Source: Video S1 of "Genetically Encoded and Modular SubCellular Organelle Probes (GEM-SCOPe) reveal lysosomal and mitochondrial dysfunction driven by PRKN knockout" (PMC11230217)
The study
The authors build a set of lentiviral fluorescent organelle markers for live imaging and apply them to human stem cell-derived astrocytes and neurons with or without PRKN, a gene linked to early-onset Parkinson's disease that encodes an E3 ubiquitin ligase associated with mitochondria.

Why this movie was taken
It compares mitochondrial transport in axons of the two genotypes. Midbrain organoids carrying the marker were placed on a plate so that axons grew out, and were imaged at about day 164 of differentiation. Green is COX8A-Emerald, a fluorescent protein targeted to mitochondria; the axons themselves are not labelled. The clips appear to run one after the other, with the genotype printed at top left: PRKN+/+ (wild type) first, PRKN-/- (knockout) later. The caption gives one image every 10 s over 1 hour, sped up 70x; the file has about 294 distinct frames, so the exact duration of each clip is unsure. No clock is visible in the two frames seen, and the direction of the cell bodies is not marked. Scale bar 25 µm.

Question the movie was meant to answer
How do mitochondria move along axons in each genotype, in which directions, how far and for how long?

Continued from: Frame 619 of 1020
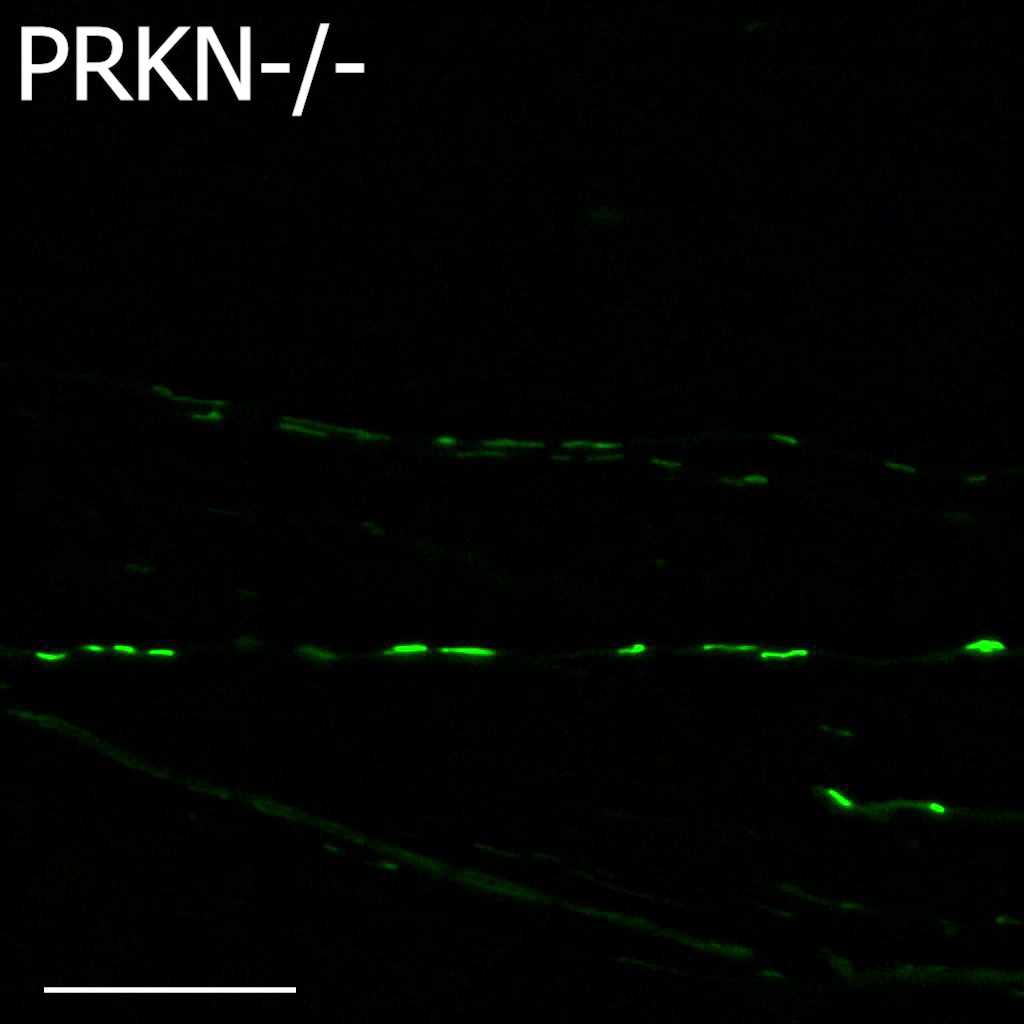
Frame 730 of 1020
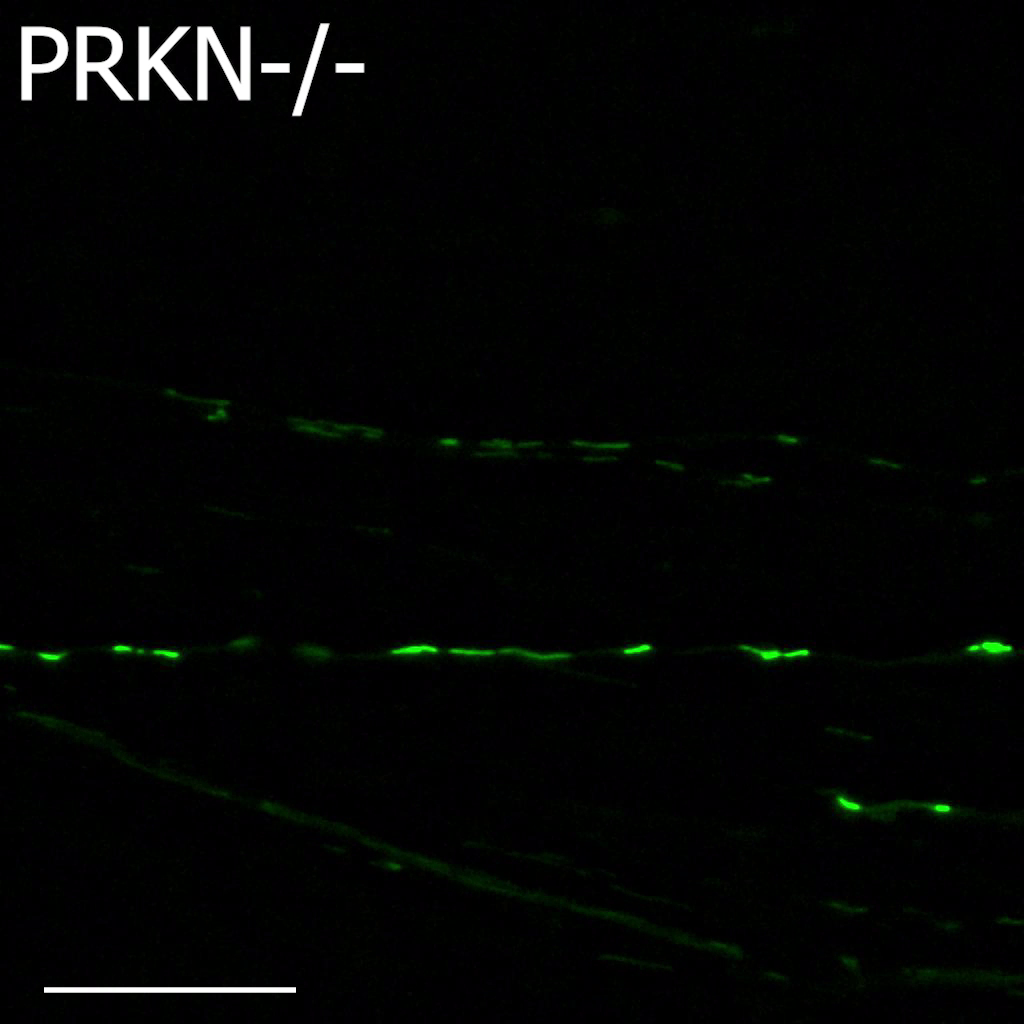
Loss of Parkin does not prevent sustained transport, fast or slow, in either direction: the rod beside its parked neighbour divides or parts, most of it reversing to the left while a small piece passes the neighbour and runs right. That piece covers about 14 µm in some 40 s, near 0.3 µm/s, and reaches the rightmost mitochondrion. The main rod goes almost 20 µm left in about nine minutes, if images are 10 s apart. It stalls for some five minutes against a compact parked mitochondrion, then leaves the far side at about 0.07 µm/s, and a piece from the long stretch moves out to meet it. The parked organelle hardly moves, so the axon leaves room for traffic around anchored mitochondria. Kinesin and dynein are probably both at work, but without the soma's position neither can be matched to a direction.

Two more mitochondria then run left from the rightmost one, each covering about 13 µm, the first in four minutes and the second in under two. The parked neighbour afterwards gains a tapering leftward end, through overlap or fusion. Near the left edge, the rod that had separated there also leaves leftward past its parked neighbour, about 10 µm in two minutes. Mitochondria in the bundled axons mostly rearrange locally.

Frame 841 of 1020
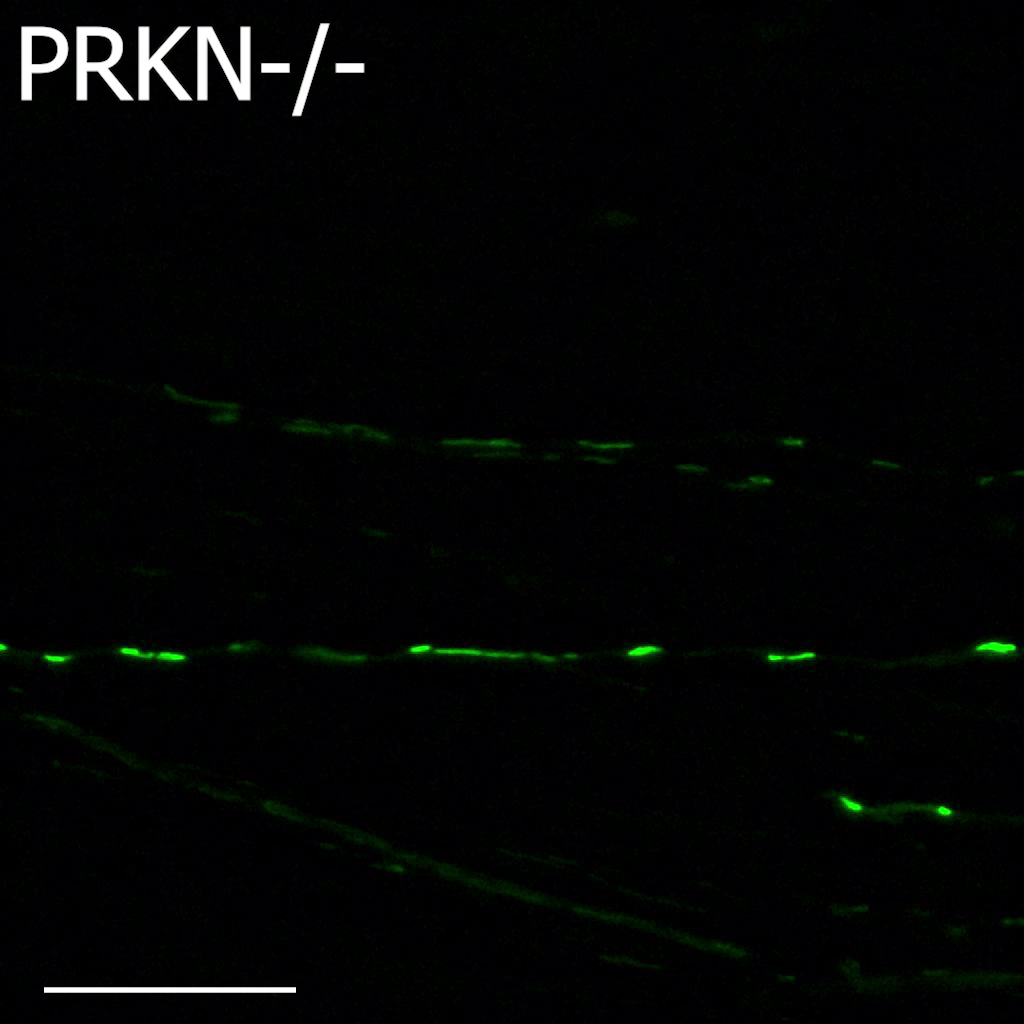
In the brightest axon lacking Parkin, mitochondria keep travelling left in relays, passing parked ones that barely move. The tapering end at the parked neighbour leaves as two small pieces that draw together and cover about 10 µm in four to five minutes, if images are 10 s apart, so overlap or brief contact now looks likelier than stable fusion. As they reach the compact parked mitochondrion, only a small remnant stays visible outside while the parked one thickens. Later a fragment appears on the far side and moves about 5 µm in under three minutes, slowing near the long stretch; it may be the same cargo, or a piece pinched off.

At the long stretch, the left end creeps out, then separates as a rod of about 4–5 µm and moves on, dimming as it reaches a blurred body, about 8 µm in eight to nine minutes. This may be the earlier runner emerging, or a fission product. Leftward relays prevail here, but near the left edge a mitochondrion probably goes right, past one parked organelle to the next, so both motor types remain active. In the bundled axons, one rod shifts 1–2 µm right beyond drift, and two aligned pieces become continuous.

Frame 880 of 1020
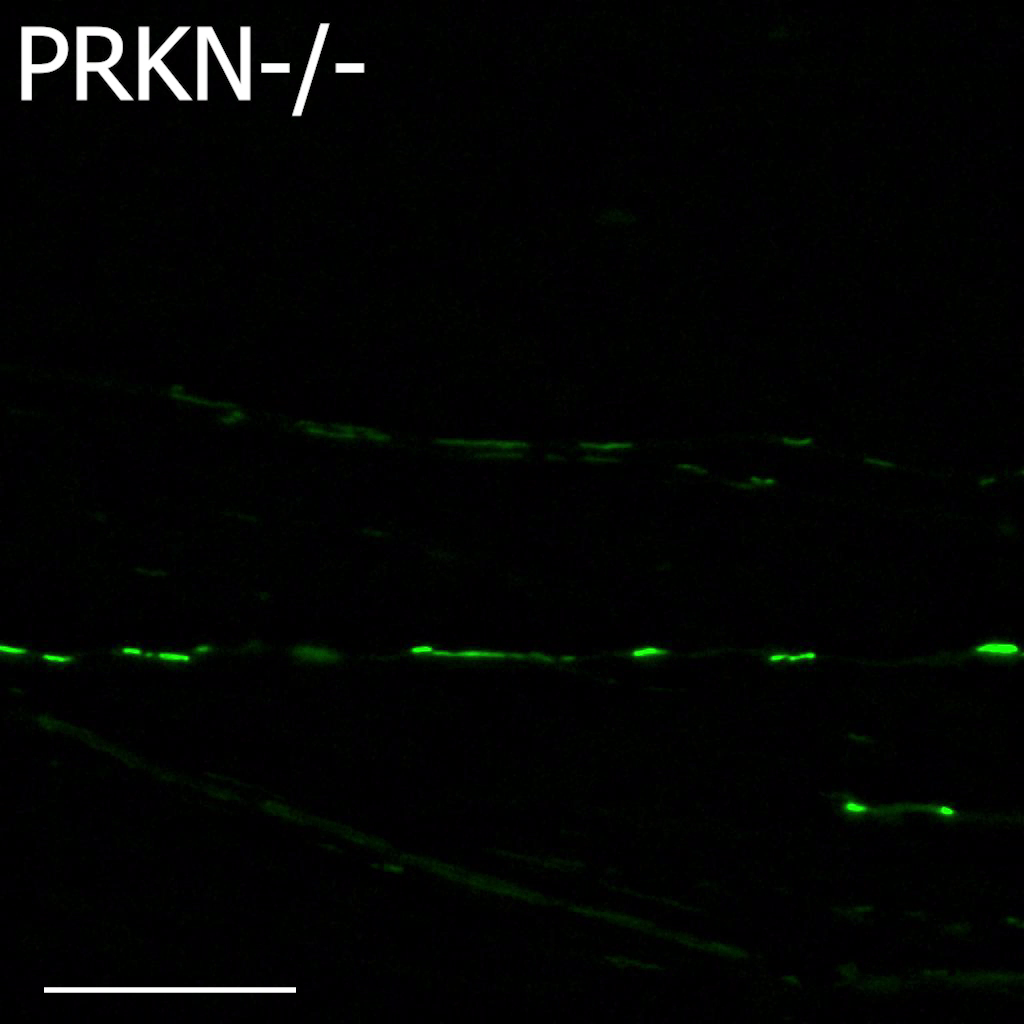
In the brightest axon lacking Parkin, a rod reverses: the one that had crept left into the blurred body seems to come out again, as a small rod leaves the body's right side and runs about 4–5 µm back to the long stretch in about half a minute, near 0.15 µm/s. The body shortens to an oval as its rightward tail goes, which the departing rod explains. Near the stretch the rod briefly looks like a thin leftward extension before its signal merges.

Farther left, a dim rod draws away from a fainter piece and creeps about 3 µm toward the parked pair over some four minutes, if images are 10 s apart, at a near-constant 0.01–0.02 µm/s until it slows close beside them. Such slow, even movement is far below the runs seen in this axon, and could reflect a tether, crowding or weak motor engagement. Between the pair, the tail of the left mitochondrion becomes a separate dot, through fission or overlap resolving.

At the left edge, a mitochondrion slides about 2 µm rightward into view, so this axon clearly uses both directions. The bundled axons barely change.

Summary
Mitochondria in these organoid axons alternate long parking with brief travel, a pattern that in other neurons reflects kinesin and dynein competing with anchors. Times assume 7 s per frame of the file, which gives about an hour per genotype, as captioned, and fits the rhythm at which images change.

In wild-type axons (frames 1–505), most mitochondria stayed within a few micrometres, and those in a probable swelling rearranged without leaving. The right-hand axons carried longer runs: a rod moved about 9 µm (17–27), a thin piece probably ran over 20 µm toward the upper left (141–167), and a thread that formed when two mitochondria joined came apart, its pieces running about 12 µm toward the lower right (329–357) and 25 µm toward the upper left (about 311–485).

In axons lacking Parkin (from 508), a rod ran about 10 µm right past a parked mitochondrion (565–583). Another went almost 20 µm left while a fragment of it ran right (641–719). Leftward relays followed, and one rod turned back right (857–861). After 880, another rod ran left about 13 µm in under two minutes (899–911), a dim one ran about 20 µm left in the bundled axons (965–1001), and threads there broke into smaller pieces. Threads repeatedly joined and separated in both genotypes, through contact, overlap, fusion or fission.

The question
The movie answers this partly. In both genotypes mitochondria move in both directions, mostly 1–5 µm per episode, with pauses of minutes to the whole hour. Long runs reach about 20–25 µm in each. Slow ones, with stalls, average 0.02–0.04 µm/s over 9–20 minutes; quick ones reach about 0.1–0.2 µm/s in wild type and 0.1–0.3 µm/s in knockout, for tens of seconds to a few minutes.

One knockout axon carried more frequent traffic, mostly leftward, but one field per genotype, differing in focus and axon density, cannot establish a Parkin effect. Anterograde and retrograde cannot be assigned without the soma's position, and runs leaving focus may be missed. Parkin is not required for sustained transport here.

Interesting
1. Moving mitochondria slow near parked ones, merge with their signal, and often re-emerge (knockout 565–841); the wild-type pair stayed joined about 17 minutes (175–325). This could mean crowding, tethering or transient content exchange, as in the kiss-and-run fusion described in other cells (PMC3359327). I am fairly confident of the encounters, but not of exchange. Photoactivating one mitochondrion's matrix would show whether label transfers, with an outer-membrane marker to resolve separation.

2. Mitochondria in a probable wild-type swelling coil, spread and compact without leaving (1–505). The swelling could be a presynaptic site, a branch point or local damage with disordered microtubules. Confinement is clear, but the swelling itself is inferred. An axon fill, a synaptic vesicle marker and tubulin imaging would distinguish these.

3. A dim strand about 70 µm long stays fixed through the knockout clip (508–1019), with a lasting gap of about 3 µm. It could be very elongated mitochondria, marker in the axoplasm, or out-of-focus organelles. I am unsure, since wild-type axons also show shorter dim stretches. Z-stacks, bleaching half the strand and a second mitochondrial marker would test this.

